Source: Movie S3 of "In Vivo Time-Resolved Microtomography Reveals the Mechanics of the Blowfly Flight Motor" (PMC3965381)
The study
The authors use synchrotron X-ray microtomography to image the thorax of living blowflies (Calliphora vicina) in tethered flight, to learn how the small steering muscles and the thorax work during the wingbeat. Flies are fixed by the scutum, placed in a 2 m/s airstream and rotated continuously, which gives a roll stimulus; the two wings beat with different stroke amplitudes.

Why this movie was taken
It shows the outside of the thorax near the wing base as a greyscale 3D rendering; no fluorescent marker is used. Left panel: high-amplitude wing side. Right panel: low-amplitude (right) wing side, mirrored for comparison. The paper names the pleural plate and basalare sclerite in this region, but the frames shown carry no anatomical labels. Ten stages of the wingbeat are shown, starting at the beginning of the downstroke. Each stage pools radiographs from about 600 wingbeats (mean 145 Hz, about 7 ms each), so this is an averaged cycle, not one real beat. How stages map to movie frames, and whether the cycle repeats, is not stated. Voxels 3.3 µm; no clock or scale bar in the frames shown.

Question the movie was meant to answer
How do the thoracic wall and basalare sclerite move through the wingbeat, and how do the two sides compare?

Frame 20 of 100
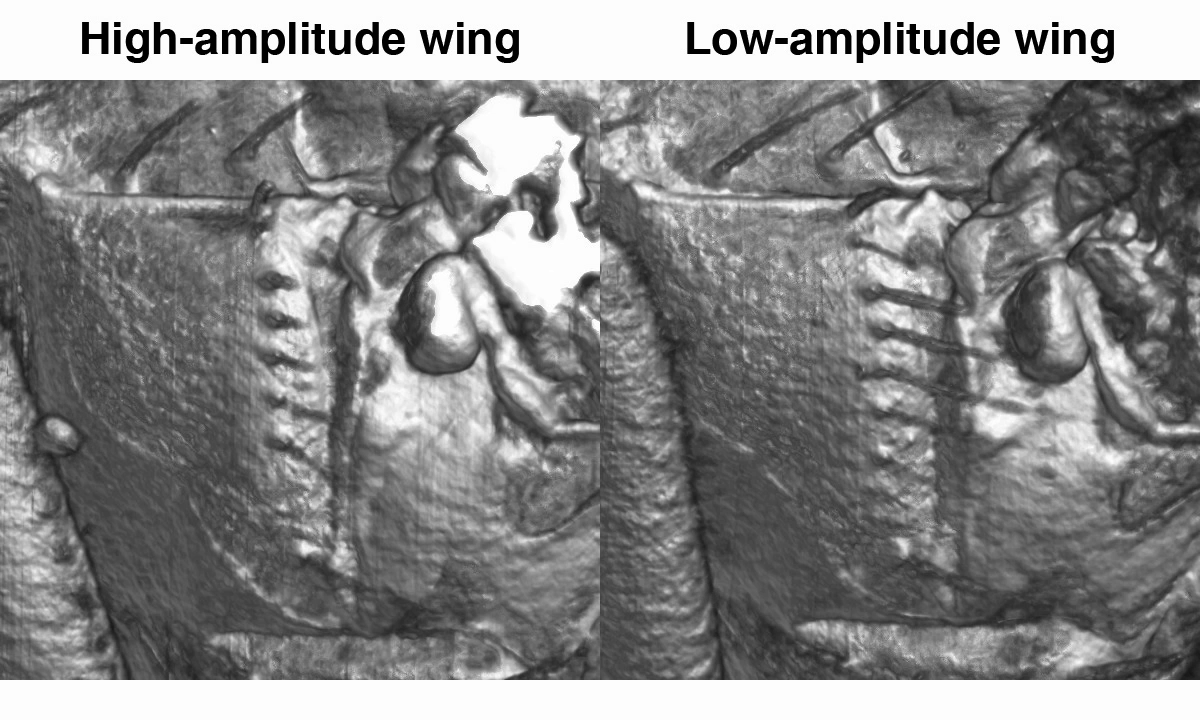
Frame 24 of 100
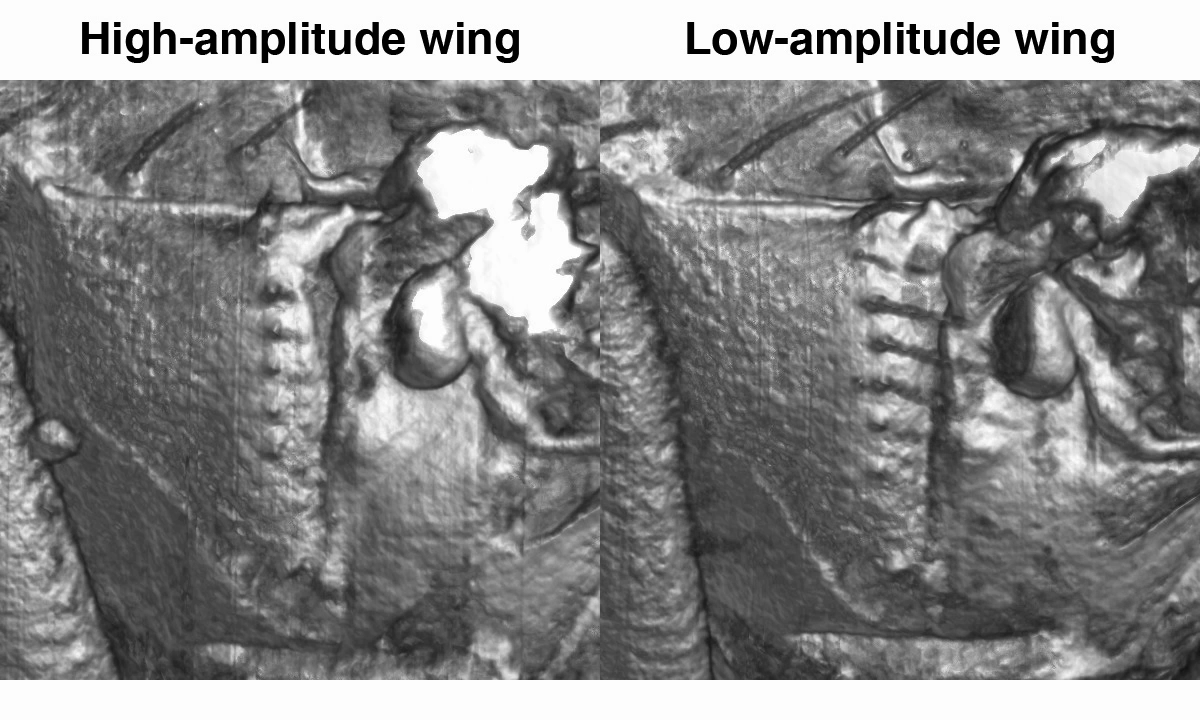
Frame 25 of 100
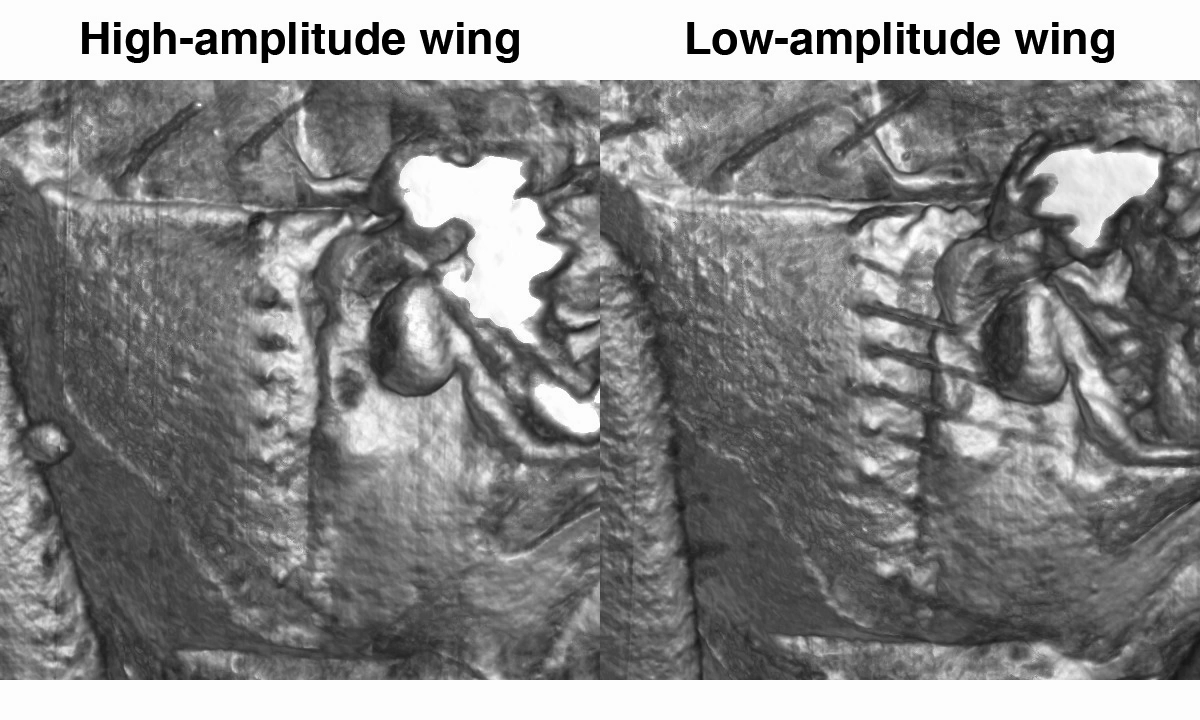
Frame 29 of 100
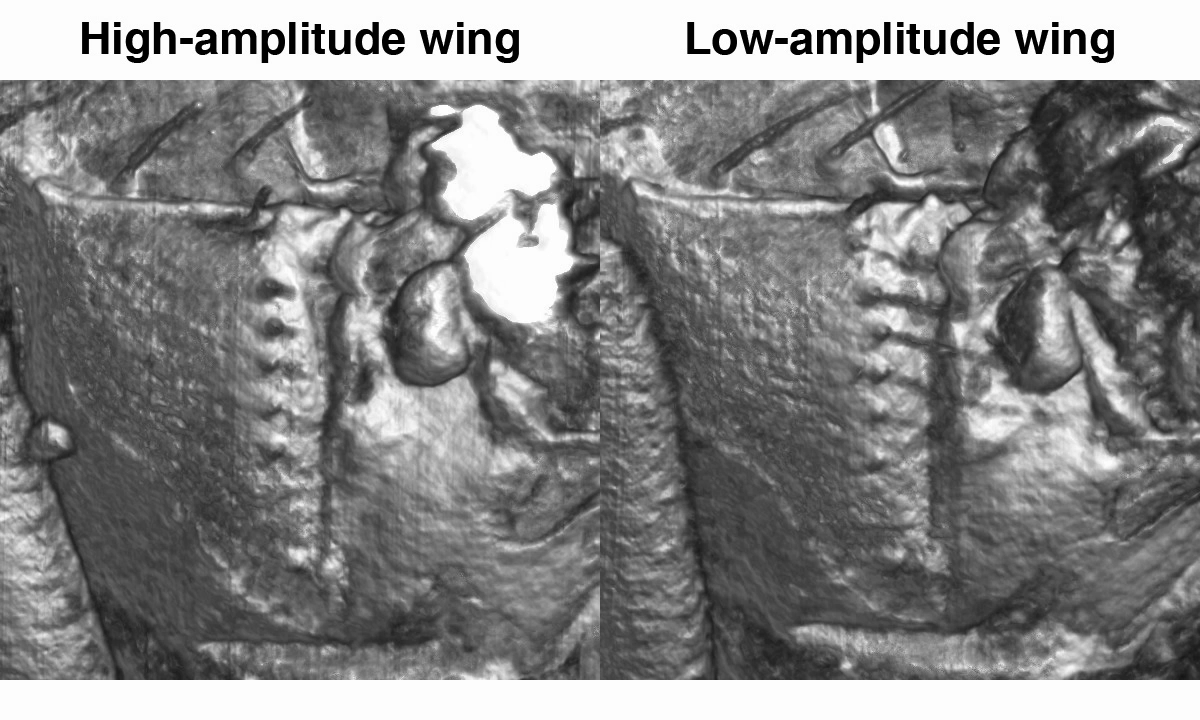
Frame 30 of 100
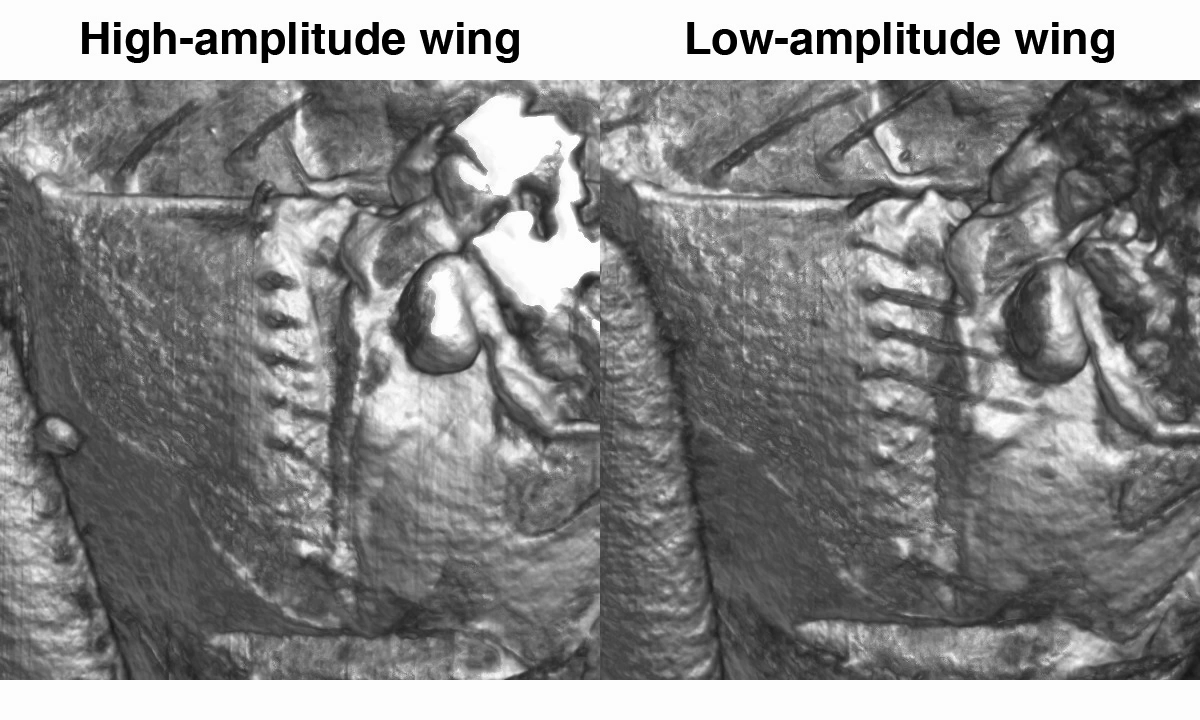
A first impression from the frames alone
The bulb passes through nearly the same in-plane position twice, but its outer face differs. In frames 24 and 29 (also 4/9, 14/19, 34/39, 44/29) the high-amplitude bulb sits at almost the same forward and vertical position, once going forward and once returning. Only on the forward pass does its prominent face carry a blank, saturated patch; on the return it is a continuous surface. The patch is present in stages 10 and 1-4 and absent in stages 5-9, once per cycle. The wing-base blank area also looks similar in the two poses, so wing elevation may be roughly matched. If the patch marks cuticle crossing the outer rendering limit, the bulb stands further out during the downstroke-like pass and further in during the return. The wall would then follow a 3D loop in which mediolateral motion lags fore-aft motion. The low-amplitude bulb shows no such patch. The notes suggested inward motion but did not identify this dependence on direction. A saturation or threshold effect is the main alternative.

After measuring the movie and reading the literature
Bulb under fly wing may return further in
In one fly's averaged wingbeat, a bulge under the harder-beating wing is cut off by the picture's outer limit on its forward pass but not on its return through the same place, which hints, without proving, that the body wall moves in and out slightly out of step with its back-and-forth swing.

The deciding test, the bulb's sideways position in the ten volumes, could not be run here. What follows is one averaged wingbeat of one fly, one side.

During each wingbeat a rounded bulb of cuticle below the blowfly's wing swings forward and down, then back. On the high-amplitude side its face is blank in 5 of 10 stages and whole in the rest. The movie repeats these ten stages, so nothing is replicated.

The observation holds. The bulb's side-view path is almost a line. The blank is larger on the forward pass in 3 of 3 matched pairs of stages: 1237 against 206 pixels, 242 against 0, and, only modestly, 1353 against 1140. The implied lag is about 25 degrees at 4 of 4 thresholds.

The blank is most likely the bulb passing the outer edge of the rendered volume. It has the flat value and edge of the cut wing base. Bristles on this side mostly end in stubs, while on the other side they run on. In Movie S1, rendered wider, the face is unsaturated in 9 of 9 stages.

If the limit is fixed and the bulb does not tilt, it stands further out near the start of the downstroke than near the lower reversal. That rests on sharper stages and is fairly safe. The lag is not. A check made for this report went partly against it: the unclipped face is rougher at stage 9 than at stage 4 in Movie S1 and on the low side, so a thin cap could be lost to motion averaging. Rim sharpness and the bulb's basal outline are the same at the two stages, which argues against gross erosion, but the cap may be too thin for those to decide. The scutum template on this side also shifts, mainly at other stages. By eye, the upper bristle stubs change little, so I have no sign that the plate in front moves in and out too. Movie S1 gave no usable depth.

The missing patch on the low-amplitude side says nothing about bilateral difference.

The paper describes antero-ventral swing of the pleural plate and plots side-view loops for muscle endpoints and the basalare tip. Its edge-sharpness test covers one phase, scutum and muscle only. I found no sideways motion of the bulb in its text or the figures opened, nor in the open papers searched. Loops in wall-linked parts are known; what remains new is the bulb and its depth lag, as an inference at about one chance in three.

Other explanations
1. Blur or threshold erosion of a thin cap on the return (0.4 as main cause of the direction dependence). For: lumpy face at stages 8-9 and rougher at 9 than 4. Against: equal rim gradient and equal basal outline at 4 and 9. It does not explain why sharp stages 6-7 lack the patch that sharp stages 1-2 have.

2. Tilt of the bulb instead of outward shift (0.25). Untestable from one view; would still be direction-dependent motion.

3. Sway or roll of the fly, or a stage-by-stage shift of the cropped volume (0.15). For: high-side scutum template moves 7-8 px vertically at stages 1-2 and 5 px at stage 10, weak correlation; low-side hardly moves vertically from the same template stage. Against: stages 4 and 9 differ by only 1 px vertically and 5 px horizontally. The paper says the scutum did not move measurably. Wing-base blanks stay large when the bulb patch is gone, but the wing base moves by itself.

4. Shading saturation (0.1). For: small ridges also reach 250-253. Against: a broad textureless plateau on a curved face; textured in stages 6-8; 0 of 9 stages saturate in S1, though its lighting may differ.

5. Coarse sampling (0.1). The 19 px gap rests on interpolation between ten stages; it exceeds the 3 px assumed tracking error.

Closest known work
Nearest: PMC3965381 (opened; same data). Same: wall-linked parts follow open loops, shown in side view for muscle endpoints (Fig 5C) and the basalare tip (Fig 7). What is left as new: the outer bulb, and in-out against fore-aft motion with a lag.
PMC3965378 (opened in passages): thorax squeezed dorso-ventrally while expanding longitudinally; no mediolateral lag in the passages read.
PMC10072941 (opened by keyword): thorax deformation and wing forces in tethered insects; no pleural loop in the passage found.
PMC13723389 (opened by keyword): ablation of the pleural wing process in houseflies; no wall trajectory in the passages found.
PMC8629423 (opened by keyword): wing-haltere coupling; no match for pleural wall motion.
Older non-open work on the Calliphora hinge could not be checked.

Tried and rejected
Recovering depth by regressing bulb position in S1 on S3: views too similar, residuals 1-2.4 px in the preferred stage assignments and the assignment ambiguous. Automatic bristle length as a depth gauge: inconsistent lengths on both sides, so it neither supports nor refutes; only the stub-versus-long difference is kept, and by eye the upper high-side stubs change little through the cycle, so there is no sign from them that the plate in front moves in and out. Left and right rim minima as an outline-size check: jumped between features, unusable; the basal rim was stable. Low side as negative control: different volume limit. Repeated cycles as replicates: copies. Cap height in micrometres: pixel scale of the render unknown.

